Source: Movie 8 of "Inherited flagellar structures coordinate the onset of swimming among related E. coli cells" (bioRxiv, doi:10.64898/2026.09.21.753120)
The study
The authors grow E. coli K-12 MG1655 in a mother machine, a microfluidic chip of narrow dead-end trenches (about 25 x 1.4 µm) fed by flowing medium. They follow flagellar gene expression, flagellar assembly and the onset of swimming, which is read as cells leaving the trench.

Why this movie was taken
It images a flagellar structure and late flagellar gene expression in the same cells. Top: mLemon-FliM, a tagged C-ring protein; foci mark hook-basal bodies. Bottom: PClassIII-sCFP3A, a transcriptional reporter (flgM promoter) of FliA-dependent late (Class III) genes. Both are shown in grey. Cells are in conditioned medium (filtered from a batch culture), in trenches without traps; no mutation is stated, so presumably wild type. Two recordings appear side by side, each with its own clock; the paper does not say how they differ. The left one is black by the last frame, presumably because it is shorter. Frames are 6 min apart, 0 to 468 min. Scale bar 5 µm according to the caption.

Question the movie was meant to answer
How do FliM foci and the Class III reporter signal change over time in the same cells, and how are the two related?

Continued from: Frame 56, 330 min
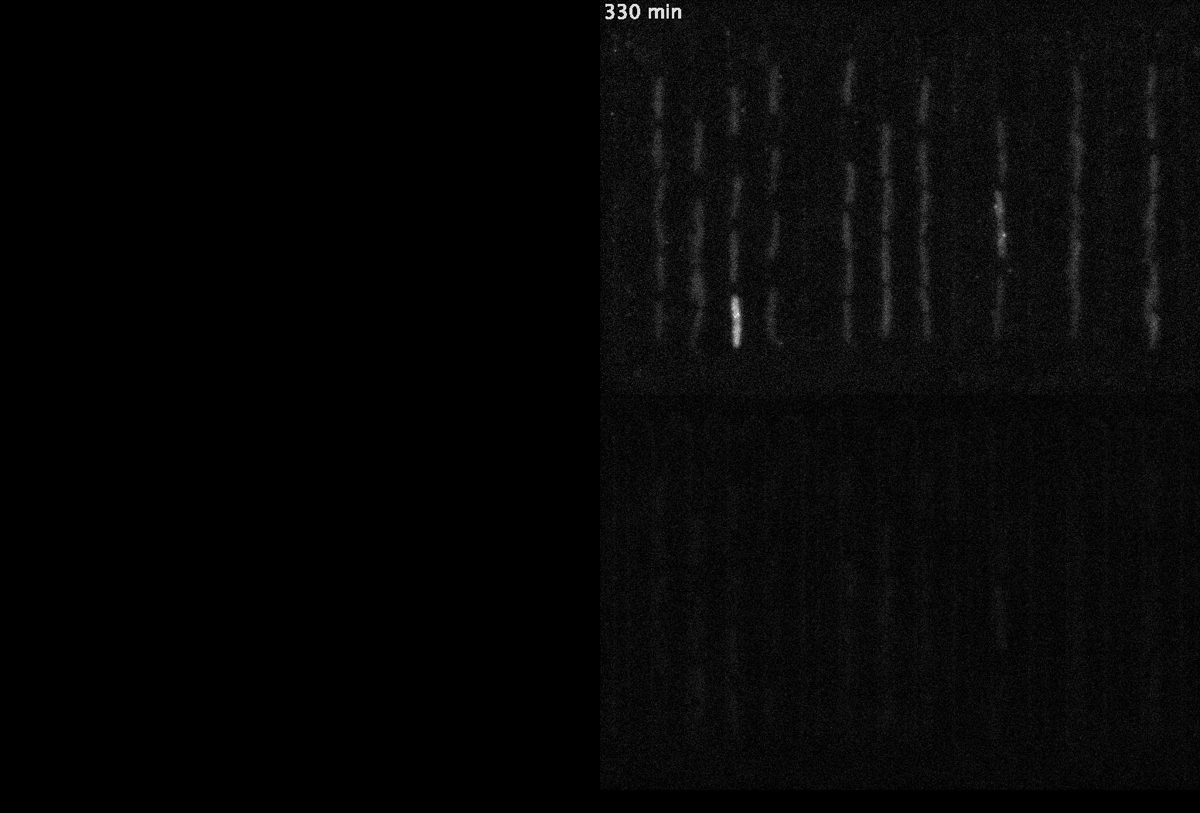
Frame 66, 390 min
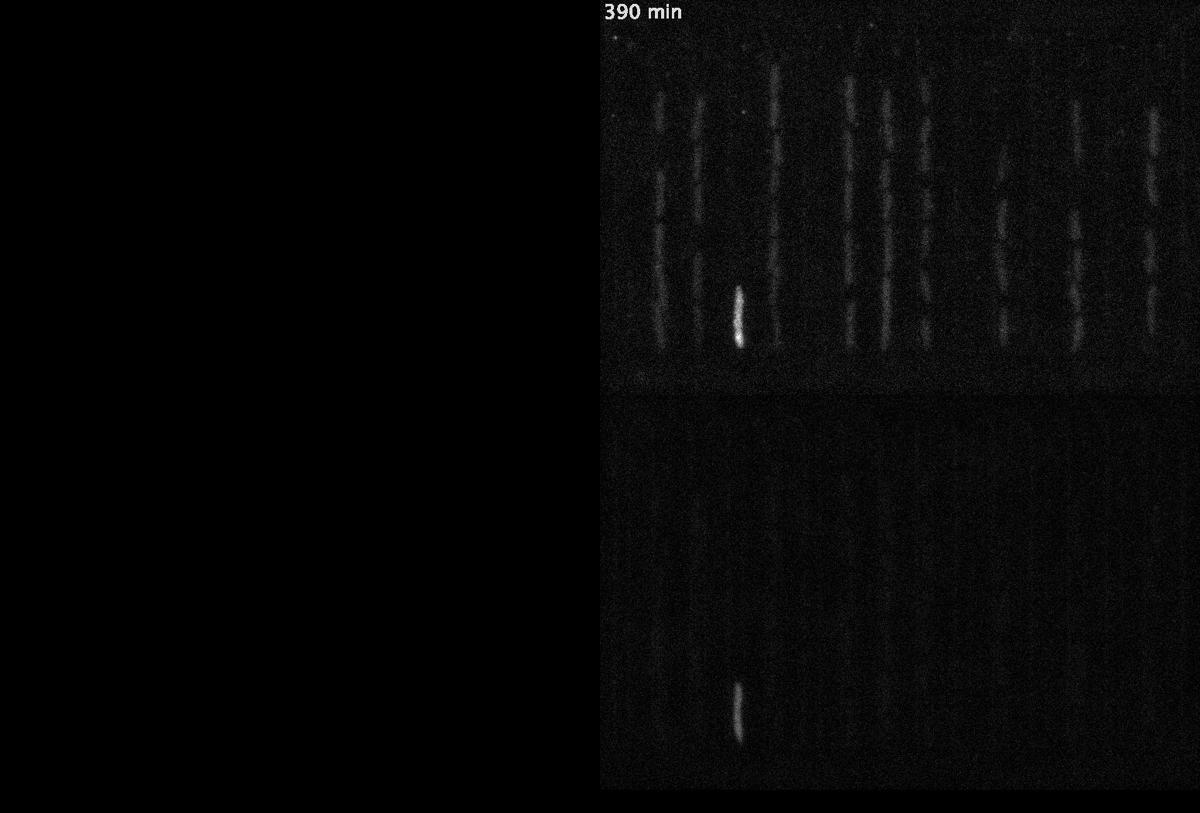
Two lineages now pass the late-gene checkpoint. In the right eighth lineage, PClassIII signal roughly doubles between 342 and 354 min and keeps rising, while FliM foci persist. A gap splits the reporter by 354 min, so this is a pair of sisters. The pair shifts mouthward by about half its own length at 354 min and returns deeper by 360 min, while neighbouring lineages hold their places; at 366 min it is leaving through the mouth, bent into the channel. Dim siblings stay behind. Movement against the direction of growth, then exit, makes swimming likely, though it was not followed within a frame interval.

In the right third lineage, the innermost cell divides by about 348 min. A FliM spot stays near the dead-end pole through 360 min, so C-rings probably precede late expression there. Its dead-end daughter becomes Class III-positive at 366 min and rises steadily to 390 min. The mouthward daughter holds only about half as much mLemon-FliM and looks punctate from 360 min, yet it follows about 12 min later: faintly positive at 378 min, nearly as bright as its sister at 384 min, and already split into two. By 390 min those two and the dim cells ahead are gone, probably by swimming, leaving the dead-end daughter alone. Sisters sharing out one cell's basal bodies thus activate FliA close together despite unequal total FliM.

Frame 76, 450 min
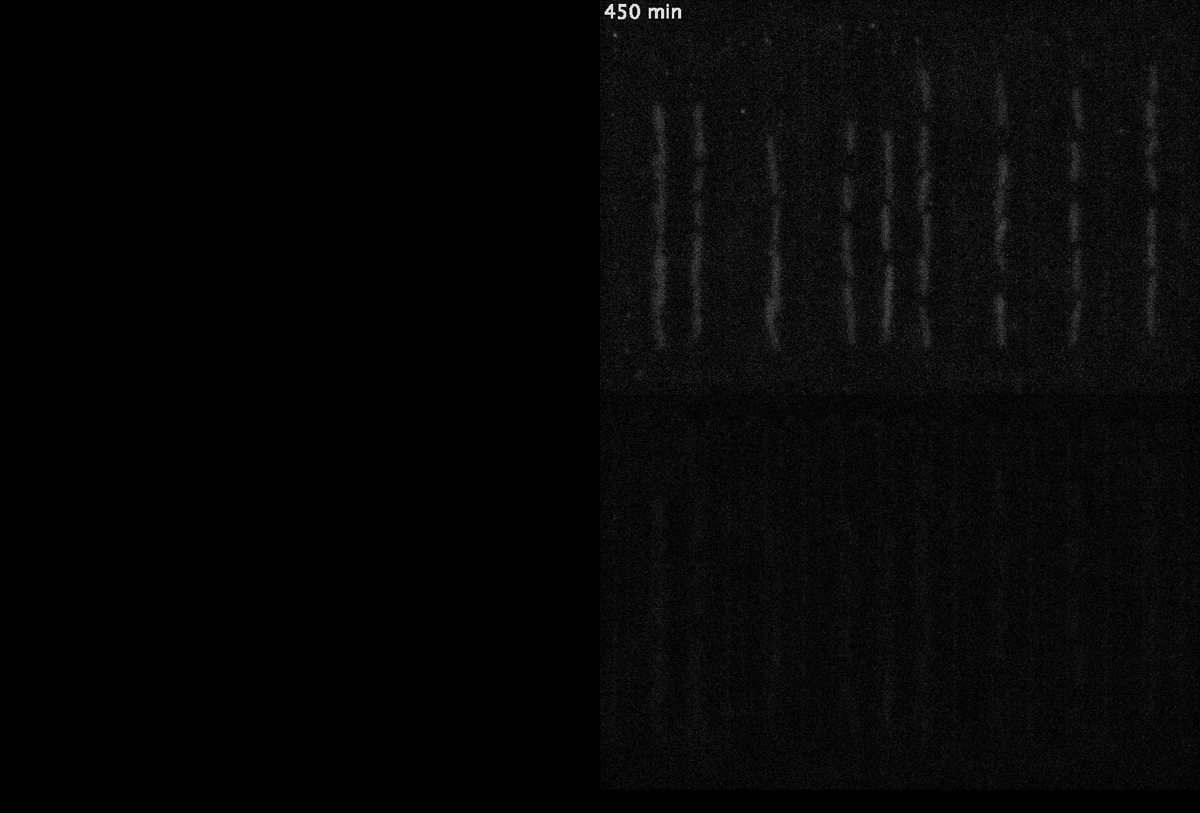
The last late-gene-active cell of the right third lineage finishes its programme, divides, and its progeny leave. Its PClassIII signal is brighter at 402 min, so FliA is still driving late genes, while mLemon-FliM shows several foci, probably basal bodies. By 408 min a gap splits the cytoplasmic reporter, marking septation. Each half carries foci and inherited reporter, so both daughters probably start with basal bodies and late proteins already made.

The cell had already moved off the dead end by 402 min with no sibling behind to push it, which hints at weak motility or drift. By 414 min the pair has moved further, to mid-trench, again with nothing behind it, and its reporter is still rising. By 420 min both daughters are gone and the trench stays empty. Swimming is likely, roughly 50 min after Class III signal first became visible at 366 min, a delay that would allow filaments and stators to assemble; flow or lysis is not excluded.

The remaining lineages keep growing with low, diffuse FliM and silent Class III, so activation remains confined to rare lineages despite the shared medium.

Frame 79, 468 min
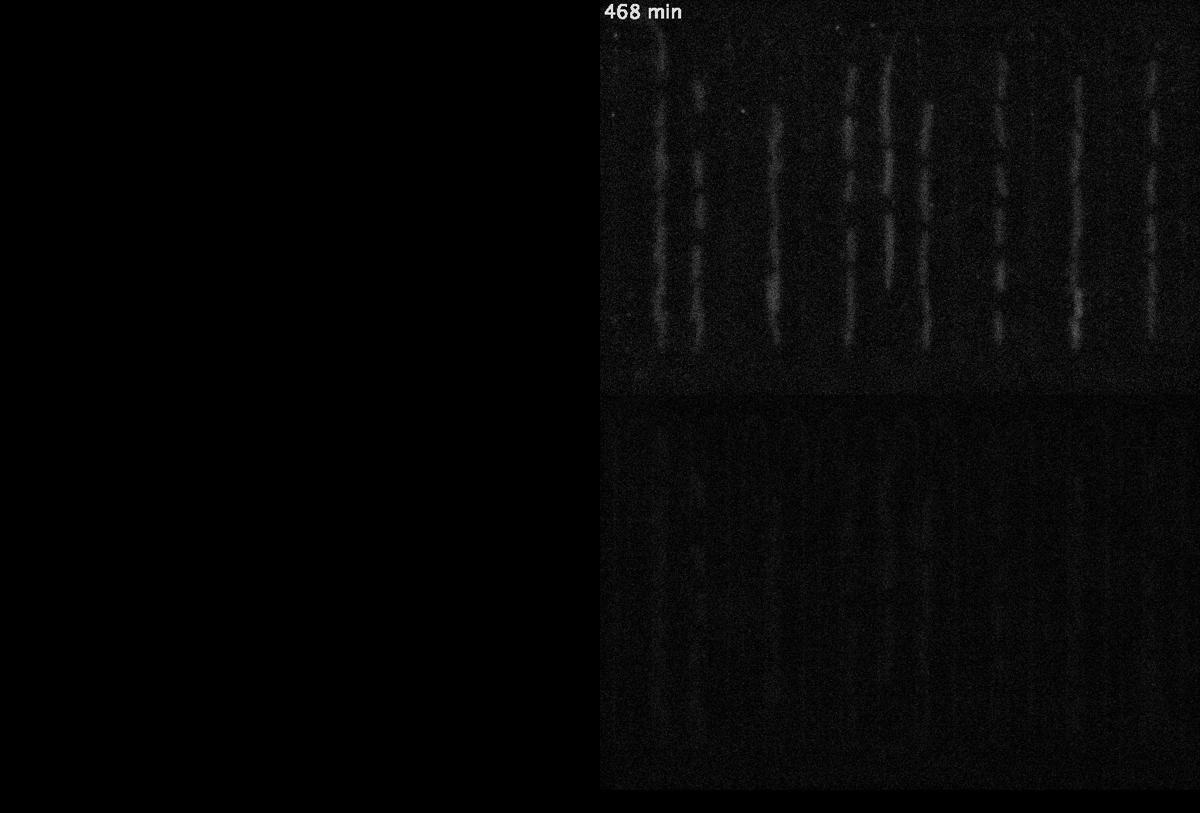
Most lineages end the movie still growing, with FliM low and the late-gene checkpoint closed. Only the innermost cells of the second-to-last occupied right-hand trench seem to start another FliM rise: dim at 450 min, slightly brighter by 462 min and patchy at 468 min. This may be an early Class II pulse, but the recording stops before foci or FliA activity could follow. A broader bright patch near the dead end of the third occupied trench may simply be overlapping cells.

In the fifth occupied trench, the whole file slides off the dead end between 456 and 468 min without clear PClassIII signal. Fluid movement or drift is more likely than swimming, which weakens my earlier hint of motility from a similar shift at 402 min.

The very faint Class III streaks follow most lineages and are probably cellular background. Overall, FliM accumulation and foci preceded clear late expression in the few activated cells, but many FliM rises faded without it, consistent with a checkpoint but not proof of one.

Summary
E. coli* builds flagella through a cascade. From other work, FlhDC switches on Class II genes, including FliM, while FlgM holds FliA inactive until hook-basal bodies are finished and export FlgM (PMC7549644). Here most of the 24 lineages grew, divided and pushed cells out for hours with dim, diffuse mLemon-FliM and no clear PClassIII signal. Single cells made modest FliM pulses throughout, most of which faded or were carried out. Three lineages went further. In the left seventh, FliM rose by 222 min, foci appeared by 252 min, and Class III was faint at 258 min and clear at 264 min, when the pair had already moved from the dead end toward the mouth; the trench was empty at 270 min. In the right eighth, foci appeared at 330 min, Class III rose from then on, and a pair of sisters shifted out, back and then left through the mouth at 366 min. In the right third, a dead-end cell kept gaining FliM, showed spots from 324 min and became Class III-positive at 366 min. Its sister followed by 378 to 384 min and its progeny left by 390 min; the dead-end cell divided around 408 min and its daughters were gone by 420 min. Swimming is likely in all three, but was not resolved between frames.

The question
Largely answered for order, not for numbers. In all three lineages FliM accumulates first, foci appear next or nearly together with the first faint reporter, and strong Class III signal comes last. From visible foci to visible Class III takes about 6 to 12 min in the left seventh, 6 min or less in the right eighth, and about 40 min in the right third. The dead-end cell of the right third held the most FliM for over 30 min without Class III signal, so total FliM alone does not set the switch, and the reporter signal is not FliM signal leaking between channels. Many FliM rises had no Class III signal. This fits a basal-body checkpoint, but three cases, overlapping foci and reporter maturation time cannot establish a focus threshold or exact delay.

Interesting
1. Sisters in the right third lineage differ about twofold in FliM soon after division, yet both show foci and turn on Class III within about 12 min of each other. Shared inheritance of basal bodies could time them together while diffuse FliM is split unevenly. Moderately sure of the timing, unsure of the cause; count foci at division and track both sisters with a Class II reporter.

2. The lag from first visible Class III signal to departure varies widely: about 12 min or less in the left seventh, about 36 min in the right eighth and about 50 min in the right third. Cells starting with more finished basal bodies might swim sooner, or dim early reporter may hide the true start. Low confidence with three cases; label filaments and image faster, and use Δ*motA* cells to show how often flow alone empties a trench.

3. Many FliM pulses fade without late expression. Growth may dilute FliM before enough basal bodies form, or proteolysis may remove it. Moderately sure that pulses abort, although some cells were simply pushed out; measure fading against elongation rate, and slow growth or delete candidate proteases.

